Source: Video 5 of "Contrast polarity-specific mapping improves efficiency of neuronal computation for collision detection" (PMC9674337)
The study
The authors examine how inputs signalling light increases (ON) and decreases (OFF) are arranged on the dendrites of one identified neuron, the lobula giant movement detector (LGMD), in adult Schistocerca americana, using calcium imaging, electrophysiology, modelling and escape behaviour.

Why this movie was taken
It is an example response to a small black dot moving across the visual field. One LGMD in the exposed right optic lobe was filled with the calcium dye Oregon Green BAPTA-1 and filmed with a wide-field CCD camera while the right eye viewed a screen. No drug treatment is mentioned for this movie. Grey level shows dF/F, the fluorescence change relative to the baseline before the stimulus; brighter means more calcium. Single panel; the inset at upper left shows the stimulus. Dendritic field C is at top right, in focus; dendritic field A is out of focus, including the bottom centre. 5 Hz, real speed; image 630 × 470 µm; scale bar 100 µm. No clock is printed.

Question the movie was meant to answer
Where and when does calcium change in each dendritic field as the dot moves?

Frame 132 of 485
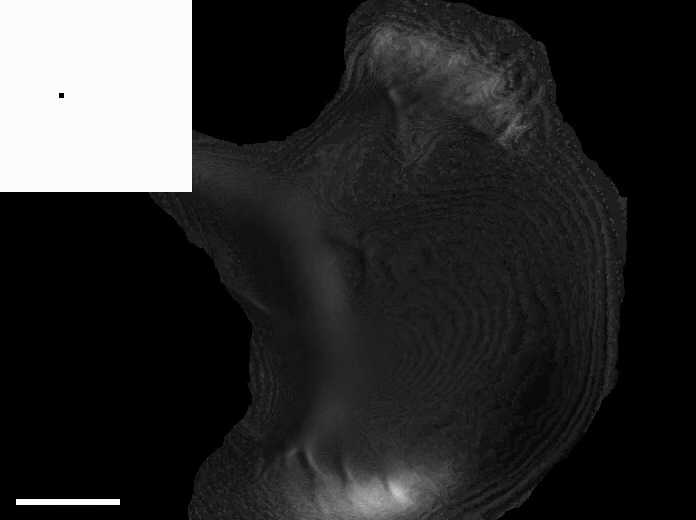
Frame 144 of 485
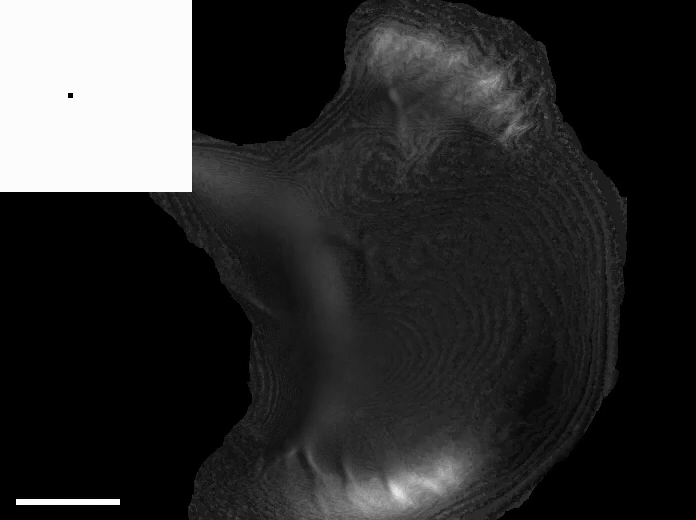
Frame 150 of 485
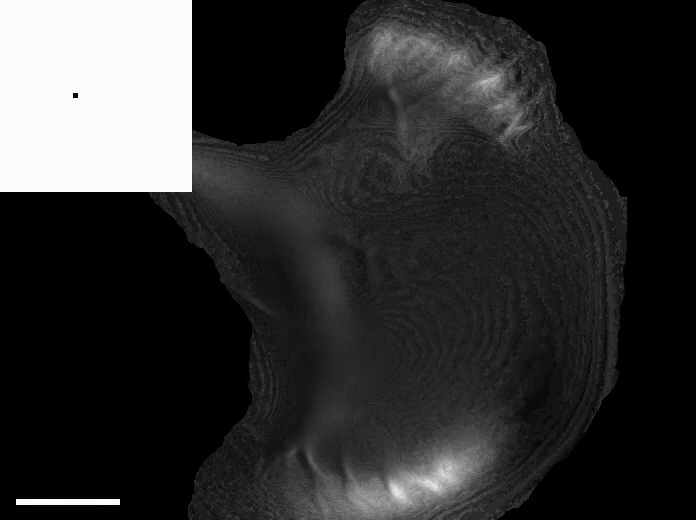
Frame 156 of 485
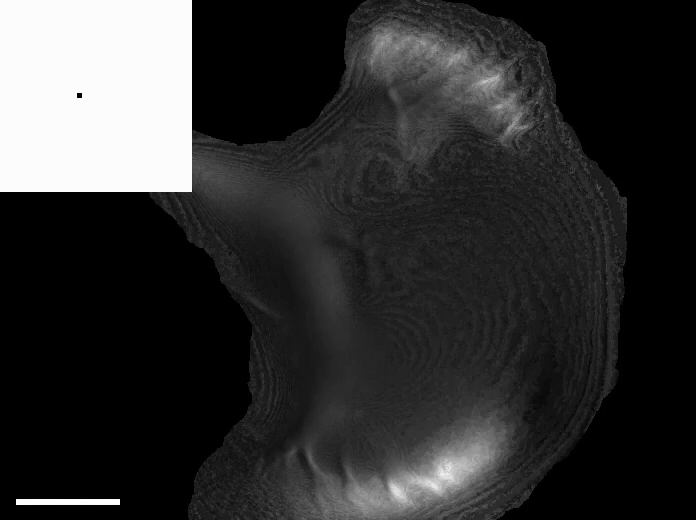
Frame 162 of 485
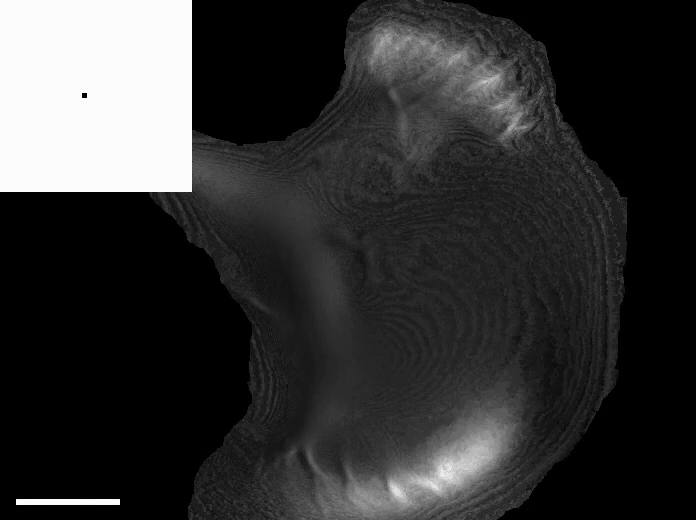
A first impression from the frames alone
Field C and the main neurite jump together, without a matching step in the older field A branches. Seen: over about two camera images field C's rise grows by about two thirds, and the faint neurite signal nearly triples, while the dot advances only a short way. The neurite then almost stops rising while field C goes on climbing. The trailing field A branches show no such step. Established from earlier work cited in the notes: low-threshold calcium channels are thought to sit near the spike initiation zone. Inference: the neuron may have crossed a threshold for a burst or a low-threshold calcium event, invading field C but not field A. If so, part of the field C signal reports output-side depolarization and not synaptic input alone.

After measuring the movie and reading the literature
Calcium step accompanies a surge in dendrite input
In one movie of a black dot crossing a grasshopper's view, calcium jumped within about 0.4 s at the neuron's spike-starting zone while estimated input roughly doubled both in dendritic field C and at the moving front in field A, so the jump is better read as a spiking response to stronger input than as output-side calcium invading field C alone, though no spikes were recorded.

The jump is real in this movie, the only OFF-dot trial available. Between camera images starting at frames 132 and 144, calcium at the neurite near the inset triples (8.6 to 26.1 grey levels above baseline) and then nearly stops rising. Field C gains 67% and climbs on. The increments are tens of times the baseline scatter. The tissue does not move, and the neurite signal is a separate spot. Scatter from field C is unlikely: in Video 6 C rises 77 levels with 21 at the neurite. The paper identifies this neurite as the spike initiation zone, SIZ.

The comparison with field A misled the first reader. Branches the dot has passed are nearly flat, but they no longer receive input. Over the whole of field A, estimated drive rises from 2.6 to 5.2 and 6.8, then falls to 3.3 after frame 168. Field C goes 5.2, 10.7, 9.7, 5.1. The two correlate at 0.93 in a window chosen after the fact, while the dot moves at constant speed.

The best reading is a surge of input to both fields, with the SIZ answering by a burst or faster firing. The SIZ influx is a two-image pulse, whereas C stays raised for about five. The paper states that dendrites lack voltage-gated calcium channels, and that local acetylcholine raised calcium only in exposed branches.

Several results weigh the other way. Relative to its earlier rise, C's step is stronger near the stalk, as invasion would give, and resembles the later rise less (r = 0.52) than the earlier one (0.80). SIZ drive tracks C (0.87) better than A (0.78). Field A's drive rises again at frame 204 without an SIZ pulse. A second trailing A region rises slightly. In the two ON-dot movies the joint step did not recur: in Video 7 the SIZ stepped without C accelerating, though a field A spot did; Video 6 shows no step. Video 7 argues against invasion of C, but equally shows that a C surge is not needed.

Seen: the step, its timing and its places. Untested: spikes, voltage, channel type, the cause of the surge, and whether it would repeat. A minor output-side part in field C cannot be excluded at 5 Hz. Earlier modelling predicts bursts after sudden depolarization, and bursts to small moving objects are reported. The paper plots neither the SIZ for moving dots nor field C for the dark dot, so this is an unplotted detail of a known kind.

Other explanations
1. Output-side calcium invading field C (the first reader's reading): 20%. For: C and SIZ begin in the same image; stalk-weighted step relative to the earlier rise; C tracks SIZ better than A does. Against: field A rises too; C outlasts the SIZ pulse; in Video 7 SIZ steps without C accelerating; local ACh raised calcium only in exposed branches. A minor contribution cannot be excluded at 5 Hz.
2. Low-threshold calcium event at the SIZ rather than plain faster firing: undecided, nested in the main explanation. Earlier modelling puts such channels at the SIZ and half the neurite.
3. Coincidence: the A front merely entered a better-focused or magnified part of the dendrite, while C and SIZ changed for another reason: 15%. Eventual peaks along the front are similar (83-89), but it moves about twice as fast there.
4. Scattered field C light or movement/illumination: <5%. In Video 6 C reaches 77 with SIZ 21, bounding scatter near 0.27 of C, if it is the same cell and focus; here SIZ gains 17.5 for C's 15.9. Shifts <=0.1 px.

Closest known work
Nearest: PMC9674337 (opened; source). Same movie; SIZ calcium as read-out of output; nicotinic field C calcium. Left as new: the single-trial SIZ step during an OFF dot and its timing with A and C drive.
PMC5997271 (opened in passages): LGMD calcium imaging with small translating squares; SIZ calcium reflects channels opened by spiking, citing Peron and Gabbiani 2009 (seen only as cited). Passages read describe no single-trial step.
PMC5947989 (opened in passages): low-threshold calcium channels modelled near the SIZ; sudden depolarization gives bursts, smooth ramps do not. No calcium event during a dot.
PMC4677101 (opened in passages): LGMD/DCMD bursting, with cited reports of bursts to small moving objects. Spikes, not calcium.

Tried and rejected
Scatter from C (bounded with Video 6); motion; illumination step (one trailing A region flat); uneven dot motion. Timing lead of C or SIZ: both start in the same 200 ms image, not resolvable. Distance gradient inside C: mixed, none against the later rise but stalk-weighted against the earlier rise. Fixed screen position: not supported (dot 65-70 px in Video 5, 47-52 px in Video 7, none in Video 6; polarity differs). Not run: the whole-field A drive measure on Videos 6 and 7. Not pursued: small whole-image bumps at frames 306 and 366.

